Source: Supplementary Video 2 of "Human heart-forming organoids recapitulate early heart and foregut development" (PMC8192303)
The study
The authors embed single aggregates of human pluripotent stem cells (5,000 cells seeded per well) in Matrigel droplets and direct them towards heart cells by first activating WNT signalling (CHIR99021, 24 h) and later inhibiting it (IWP2, 48 h). They then examine which tissues form, how these are arranged and how they behave.

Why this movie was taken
It is part of the basic functional description of the organoids. One whole organoid, not described as mutant, was loaded for 1 h with Rhod-4, a calcium-sensitive dye that gets brighter when calcium rises, returned to medium for 1 h, and filmed live on a widefield-type microscope (Zeiss Observer Z1). Single greyscale panel; brightness is taken to be Rhod-4 signal. No structures are labelled. The exact cell line and age are not given for this movie; organoids were generally analysed on days 10-13 of differentiation. No clock is printed and the frame interval is not stated. Scale bar 500 µm.

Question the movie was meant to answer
Does the calcium signal change over time in the organoid, and if so, where and with what spatial pattern?

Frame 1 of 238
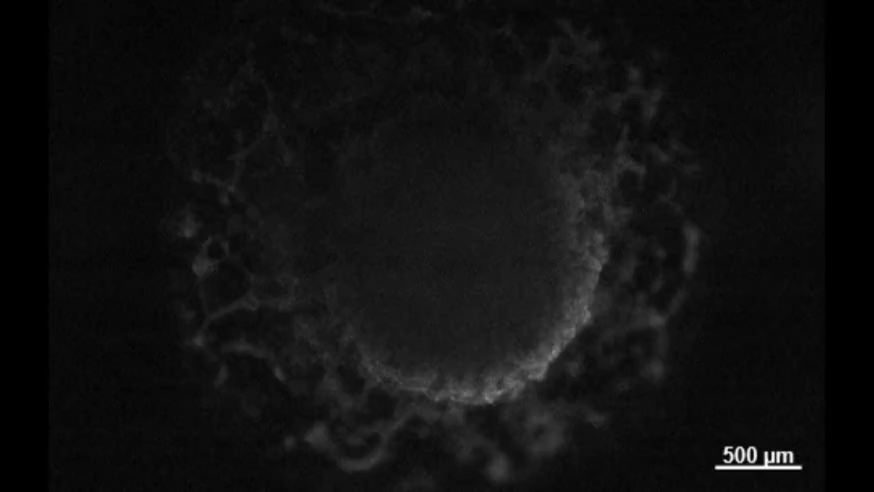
This organoid is a compact body of human cells, roughly 1.5 mm across, surrounded by a looser network of branching strands that cells have probably built by spreading into the Matrigel. WNT activation followed by inhibition steers pluripotent cells through mesoderm toward cardiac fates, so cardiomyocytes are expected here, probably alongside non-muscle cells. Organoids made this way have a cardiomyocyte layer around an inner core of foregut endoderm and endothelium, and an outer layer that also contains cardiomyocytes (PMC11567889), though nothing in this frame identifies any of these.

In cardiomyocytes generally, an action potential opens L-type calcium channels, and the entering calcium triggers further release from the sarcoplasmic reticulum through ryanodine receptors. Calcium then activates the myofilaments before SERCA and the sodium-calcium exchanger clear it. Gap junctions pass the excitation between cells, so a coupled tissue should flash rhythmically, either almost together or as a travelling wave. Rhod-4 will show whether that happens, and whether the core, its rim or the outer strands take part.

For now the rim is brightest along one arc and flank, while the interior is nearly dark and the strands are faint. One frame cannot tell whether that bright stretch holds raised calcium or simply more dye, more cells or better focus, nor separate resting tissue from silent tissue, so only changes over time will be informative.

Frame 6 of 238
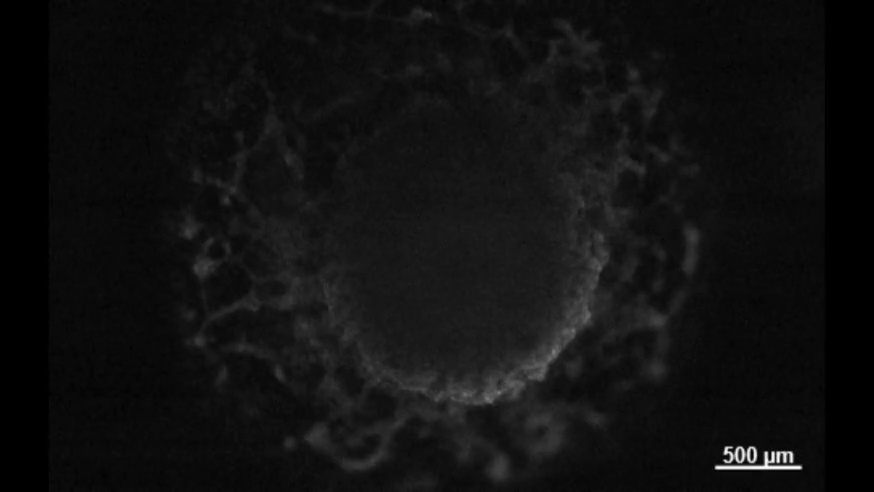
The organoid is carrying a calcium rise from one part of its periphery to the next while an earlier part recovers. Rhod-4 signal falls by about a tenth along the bright arc and its flank, and over the same few frames it climbs by about a fifth in the opposite flank. In cardiomyocytes the decay would reflect SERCA returning calcium to the sarcoplasmic reticulum and the sodium-calcium exchanger exporting it. The first frame therefore caught the bright flank near the end of its own rise, not at rest.

The outer strands take part. Those above the bright flank brighten first, within a frame or two, then those above the far rim and beside the opposite flank follow about three frames later, gaining 40-50% at the clearest sites. They hardly move while doing so, and the ordered spread suits calcium passing from group to group better than tissue drifting into focus. The direction is from the bright flank, past the far rim, to the opposite flank. Whether cardiomyocytes in the strands carry it cannot be told from Rhod-4 alone.

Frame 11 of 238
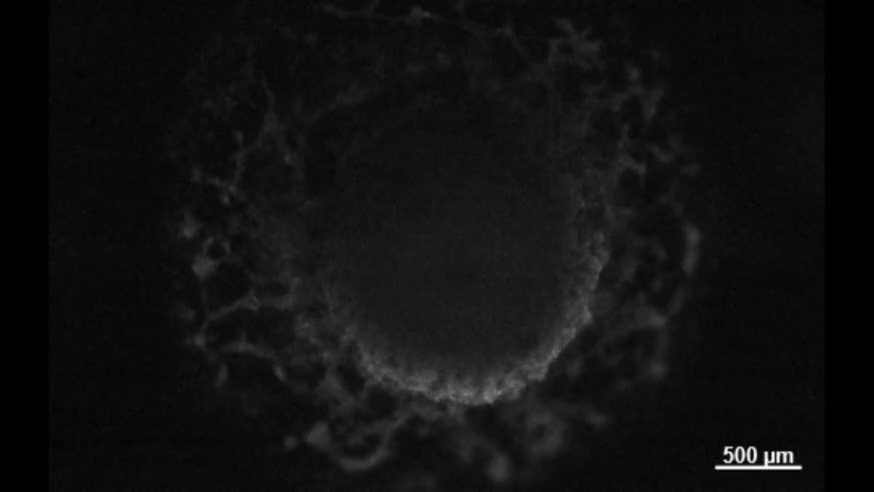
The organoid's wall fires a clear calcium transient in its brightest arc, next in line after the opposite flank. Rhod-4 signal in the part of the arc nearest that flank rises by about a third within five frames, and the middle of the arc follows by about a fifth, while the far end of the arc and the bright flank are still declining. One stretch gains as others lose because the tissue is excited in sequence, not all at once. A fast rise after a slow fall is what cardiomyocytes typically show, as channel opening and store release outpace calcium clearance.

The opposite flank peaks early in the interval and begins to fall, so the active zone has passed through it into the arc. The strands follow the same order: those beside the opposite flank peak and start to decline, and those between it and the arc now brighten. The wall's outer edge stays in place, so shifting tissue does not explain the gain. Calcium therefore seems to travel along the wall with the neighbouring strands following, though its carrier cells are not identified here.

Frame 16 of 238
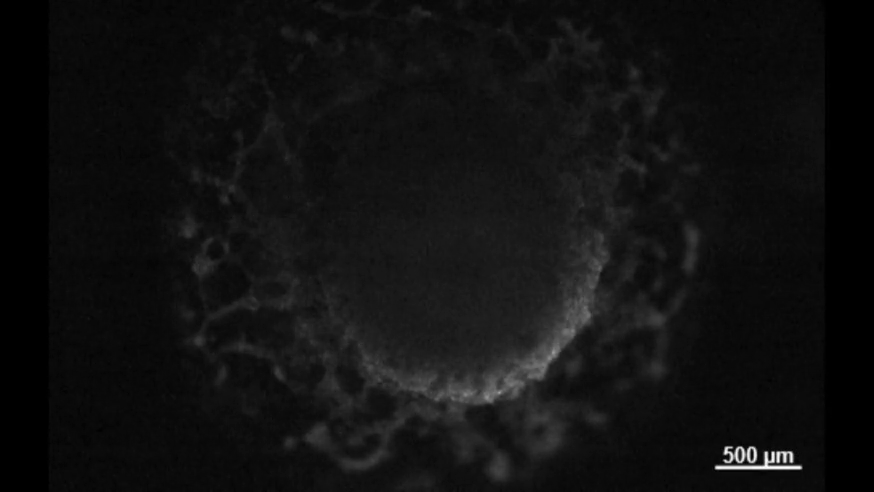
The organoid's wall keeps carrying the calcium wave along its rim. Rhod-4 signal strengthens step by step from the middle of the arc into the bright flank, while the stretch behind it, including the opposite flank, dims. The wall's outline and its small bumps stay almost in place, so the bright zone is advancing through tissue that barely moves.

If these are cardiomyocytes, gap-junction current would bring each next group to threshold, opening L-type channels and releasing stored calcium, while SERCA and the sodium-calcium exchanger clear calcium behind the front. A slower wave driven by IP3 in non-muscle cells would look similar, and without a frame interval its speed cannot decide. The strands beside the opposite flank are also declining, in step with the wall next to them, which suggests that they are coupled to it. The core stays dim.

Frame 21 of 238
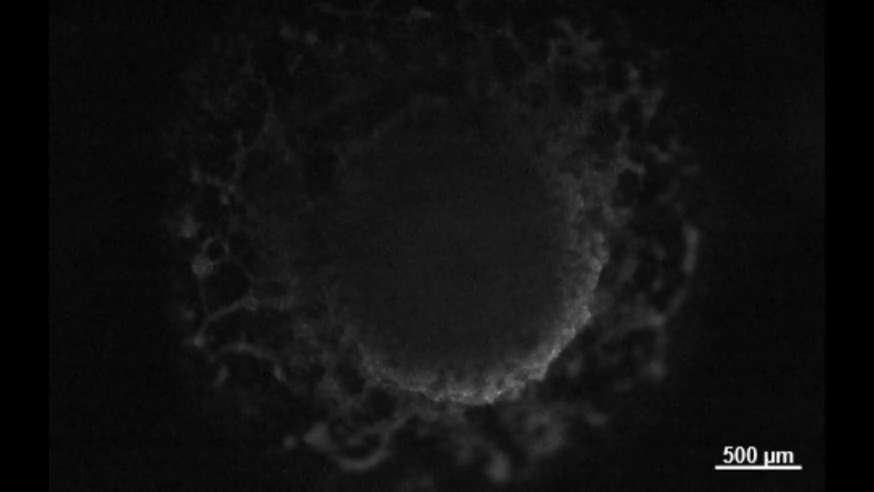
The calcium wave keeps travelling along the organoid's wall. Rhod-4 signal now rises in the next stretch of the bright flank, roughly 0.8 mm beyond the earlier front, where small clumps of cells light up in turn while staying in place. Behind it, the stretch that was brightest fades slowly, as does the haze over the adjacent core. Recruitment ahead with recovery behind strengthens the wave reading over a focus shift.

The recovering stretch remains well above the rest of the wall, so calcium clearance is slower than the front's advance, or dye and cell density are simply higher there. In cardiomyocytes, this trailing decline would reflect SERCA and sodium-calcium exchange outlasting the upstroke.

Late in the interval, the far rim lights too, faintly and not in simple order: its end beside the opposite flank brightens about a frame before its middle. Excitation may have taken a quicker, out-of-view route across the shell, or cells at that spot may be firing on their own. The strands above the bright flank begin to brighten again just after the wall beside them.

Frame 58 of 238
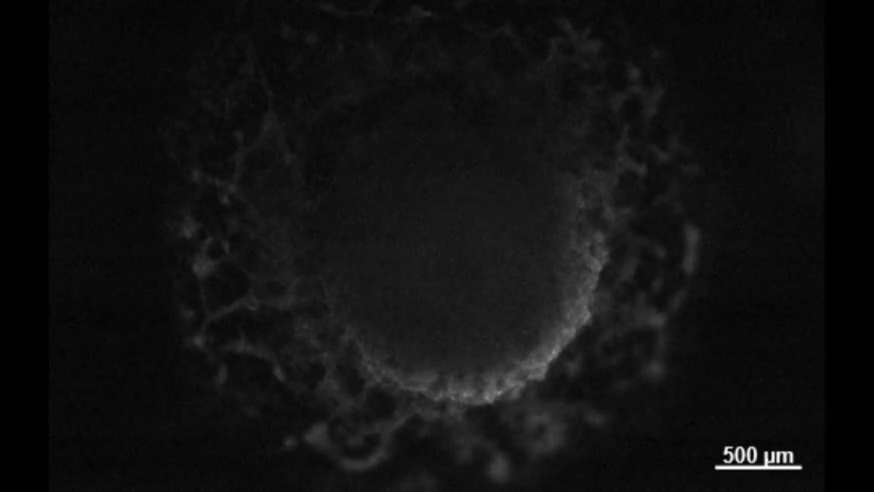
The organoid's wall now appears to carry a calcium wave that circles its whole perimeter and re-enters tissue that has recovered. Over the last 20 or so frames, Rhod-4 signal moves from the bright flank to the far rim, down the opposite flank, then through the brightest arc and back to the first flank. Because the pattern of frame 21 recurs about 20 frames later, the circuit probably repeats, with no obvious fall in amplitude.

Some part of the ring seems active throughout, with no shared rest. This favours re-entry, in which gap-junction current follows a loop long enough for sodium and calcium channels to recover before the front returns. The far rim is the exception to a simple march: its end beside the opposite flank again lights about a frame before its middle, so two bright patches join there. A shortcut through muscle out of view could do this, but so could pacemaking cells at that spot, so a pacemaker firing at each circuit's end remains possible. The dim core could act as an unexcited centre, or simply lie out of focus.

Strands around the far rim and opposite flank brighten one to three frames after the wall beside them and then decline, as expected if the wave also spreads outward.

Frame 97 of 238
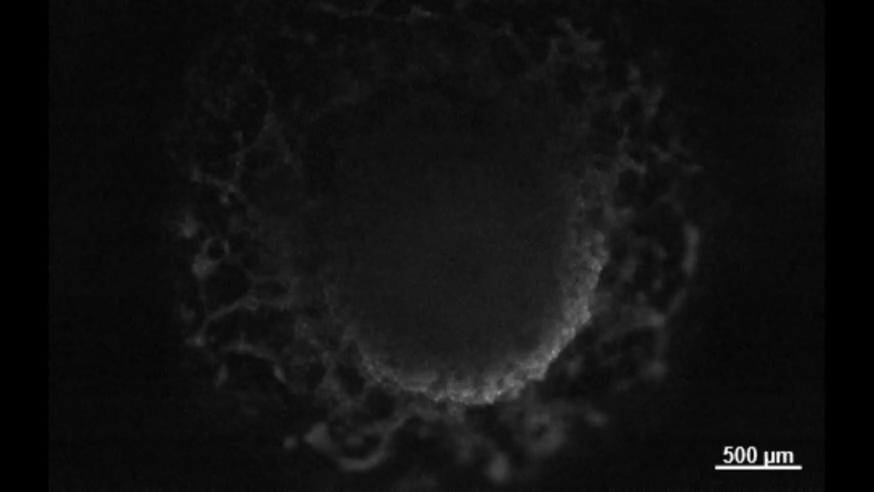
The organoid's wall keeps its circulating calcium wave going, essentially unchanged: Rhod-4 signal returns to nearly the frame-58 pattern after about two further circuits of roughly 20 frames each. In the latest circuit, the signal climbs the bright flank, lights the far rim, passes down the opposite flank and re-enters the brightest arc, in the same direction as before. Peak signal shows no clear loss, so cells seem able to clear calcium and recover excitability between passes.

This persistence is compatible with re-entry. A pacemaker in an evenly conducting ring would normally send two fronts in opposite directions that meet on the far side and cancel, whereas here one direction holds through the opposite flank, the arc and the bright flank. Only the far rim departs from this, where a patch near the opposite flank lights slightly early and meets the main front, so a pacemaker there with one-way block is not excluded. The wall's bumps stay in place, which argues against movement as the main cause. Cardiomyocytes joined by gap junctions remain the likely carriers, but calcium imaging alone does not show their identity or electrical activity.

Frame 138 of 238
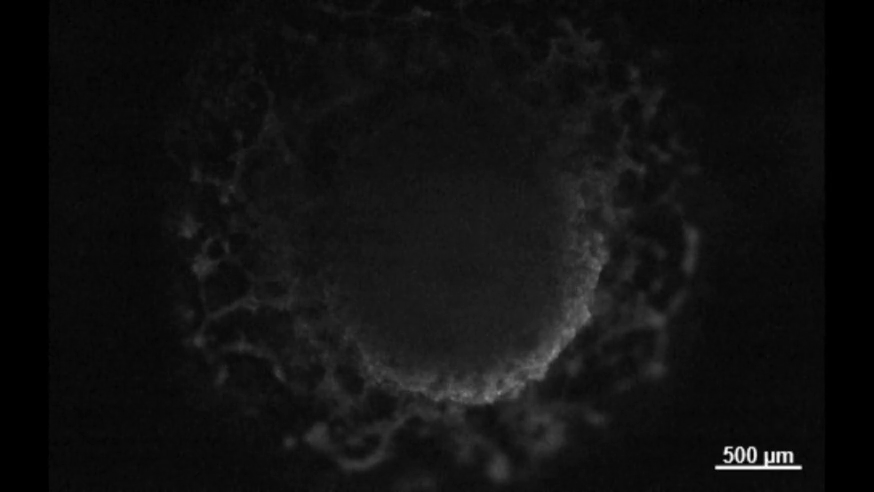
The organoid's wall is still carrying the circulating calcium wave, after about two more circuits. In the latest, Rhod-4 signal leaves the bright flank, lights the far rim from both ends, passes the opposite flank, then strengthens again in the brightest arc and the first flank. The circuit still takes about 20 frames, with no clear loss of peak signal and no reversal of the overall direction.

A stable circuit suggests that conduction speed and recovery time are holding steady, probably because each group of cells regains excitability before the front returns. If this is re-entry, the path length and conduction speed set the rhythm, as in atrial flutter, rather than a pacemaker's own firing rate; a pacemaker with one-way block remains possible.

The brightest arc dims as the wave crosses the opposite side but never falls to the level of the rest of the wall. Part of its signal is therefore a standing baseline, probably from dye loading, cell density or focus, so regional brightness cannot rank calcium release.

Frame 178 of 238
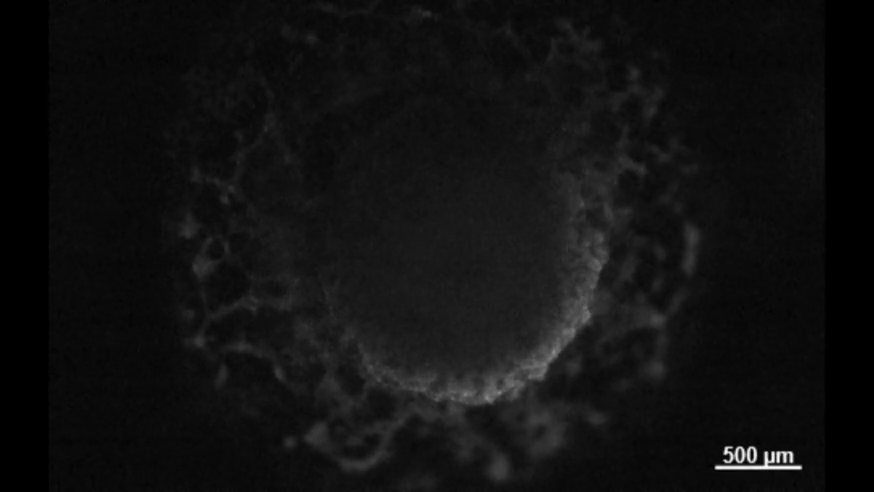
The organoid's wall has not visibly changed its behaviour: the circulating calcium wave completes about two more circuits at roughly 20 frames each and returns to nearly the frame-138 pattern. In the latest circuit, Rhod-4 signal leaves the bright flank, lights the far rim from both ends, rises along the opposite flank, then crosses the brightest arc back to the first flank, with no reversal of the overall direction.

Such stability suggests that the front keeps meeting recovered tissue. In re-entrant cardiac circuits generally, an excitable gap ahead of the front lets a wave persist, but calcium here falls almost until the next rise, so Rhod-4 cannot show how wide that gap is.

The ring is nearly 5 mm around, so one turn averages about 240 µm per frame, and the well-seen half of the ring is crossed at about 190 µm per frame. If one circuit took about a second, the average would be around 5 mm/s. That is slower than the roughly 2 cm/s of re-entrant waves in rings of human stem-cell-derived cardiomyocytes (PMC7070090), but far faster than typical IP3 waves. Without the frame interval, this remains a guess.

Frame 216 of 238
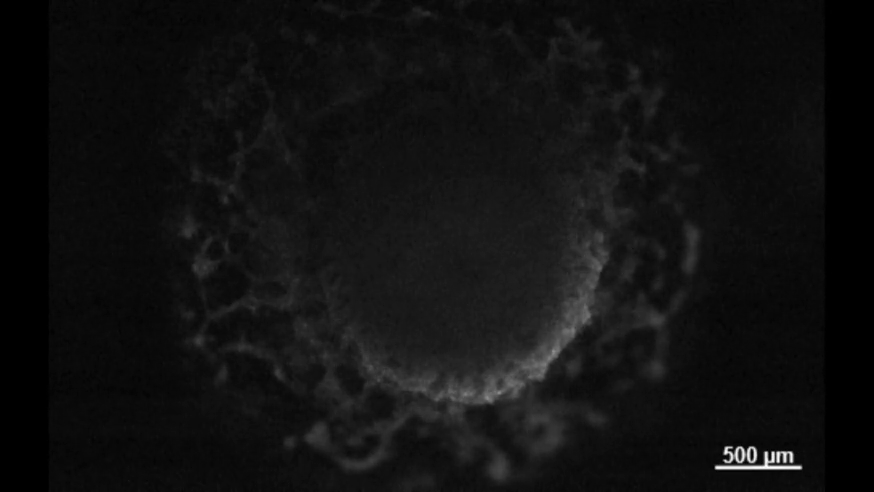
The organoid's wall is still in the same state: the circulating calcium wave makes about two more circuits at roughly 20 frames each, with no clear loss of peak Rhod-4 signal. The current frame catches the front slightly earlier in its circuit, before the upper part of the bright flank has fully risen.

In the latest circuit, the wave climbs that flank, crosses the far rim, descends the opposite flank and re-enters the brightest arc. Along the opposite flank, arc and bright flank its pace is fairly even, with no slow zone of the kind that often anchors re-entry. The far rim differs: a stretch of over 1 mm lights within about two frames, its end beside the opposite flank before its middle. At the pace seen elsewhere this would take about six frames, so excitation probably arrives by a shorter path over the organoid's closed shell, or starts locally there. The wave may pivot about poorly excitable or out-of-focus tissue over the core.

If these are cardiomyocytes, they would contract in sequence around the wall rather than together, which would probably make the beat weaker and less coordinated. The outer strands around the far rim and opposite flank flash once per circuit, shortly after the wall beside them.

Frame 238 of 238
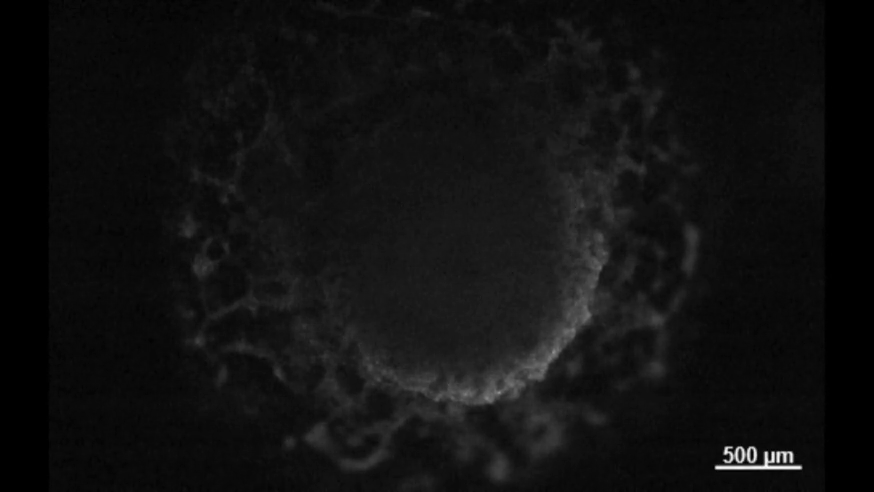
The organoid's wall ends the movie with its calcium wave still circulating. Over this interval, Rhod-4 signal climbs the bright flank, lights the far rim, rises along the opposite flank, then recrosses the brightest arc and reaches the first flank again. This is just over one circuit, in the same direction and at about 20 frames per turn, so the last frame catches the front slightly further along than frame 216 did.

Across roughly a dozen circuits, calcium therefore changes rhythmically in the wall, as a rotating wave rather than a shared flash. Cells ahead of the front seem to recover each time, probably because SERCA and sodium-calcium exchange clear calcium while membrane channels regain excitability. Gap-junction-coupled cardiomyocytes sustaining re-entry remain the best explanation, but this movie shows neither how the wave began nor whether a pacemaker, perhaps at the early-lighting end of the far rim, drives it. Voltage recording, or an attempt to stop or reset the rhythm by pacing, could test that.

Many outer strands around the far rim and opposite flank flash in this circuit too, just after the nearby wall, so excitation probably spreads outward into them. Strands beside the brightest arc change little.

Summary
The organoid's wall behaves as an excitable, connected tissue that carries a repeating calcium wave. Rhod-4 signal rises in one stretch after another around the perimeter, in the same overall direction, while the stretch behind recovers. The brightest arc shows twelve upstrokes, from about frame 11 to frame 229, spaced 19.9 frames apart without loss of amplitude. Each rises by roughly a quarter to a third within about five frames and declines over most of the cycle. The wave also spreads outward: many strands around the far rim and opposite flank flash once per circuit, one to three frames after the wall beside them. The interval in seconds is unknown.

Cardiomyocytes probably carry the wave: gap-junction current triggers calcium entry and store release in each next group, then SERCA and sodium-calcium exchange clear it. The movie shows calcium, not these molecules or cell identity. The wall shifts by only a few micrometres during a cycle, so movement does not explain the signal.

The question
Yes: calcium changes rhythmically, in the wall and in many outer strands, as a wave circling the perimeter. Activation times add up to exactly one cycle around the ring, which is what rotation means; in the study's organoid with a contraction initiation point they add up to none. Related organoids show circular beating of the myocardial layer, reported as equivalent to this model (PMC11567889). The pace is even, about 190 µm per frame, along the opposite flank, arc and bright flank. The far rim is faint and lights almost together, its end beside the opposite flank about a frame before its middle. The core shows only about a 3% change, probably stray light, and may be silent, poorly loaded or out of focus. True rate, wave speed, cell type and wave origin remain unresolved.

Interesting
1. The wave seems to re-enter the wall instead of starting afresh each cycle, as in rings of human stem-cell-derived cardiomyocytes (PMC7070090). The early-lighting end of the far rim complicates this: it could be a shortcut across the shell, or a pacemaker with one-way block. I am moderately confident in re-entry. Voltage mapping of the whole surface, and pacing to reset or stop the rhythm, could separate them. The study's NKX2.5-knockout organoid also carries a circling wave, so this pattern does not seem to require NKX2.5, though that is one movie.

2. Calcium in the wall declines until the next upstroke, with little flat rest. Clearance may be slow, as expected of immature cardiomyocytes, the wave may return before recovery is complete, or Rhod-4 may buffer calcium and prolong the decay. The shape is clear; its cause is uncertain. Slower pacing, lower dye loading, and blocking SERCA or sodium-calcium exchange would help.

3. The outer strands are not silent. At the clearest sites, more than 1 mm from the core's centre, Rhod-4 rises by about 20-50% each circuit, with a quick rise and slow fall. They may contain cardiomyocytes, which are known in this model's outer layer (PMC11567889), or non-muscle cells coupled to the wall. Strands beside the brightest arc change by only about a tenth. I am confident of the transients but not of the cells. Staining the same organoid for troponin T and connexin 43 would test this.

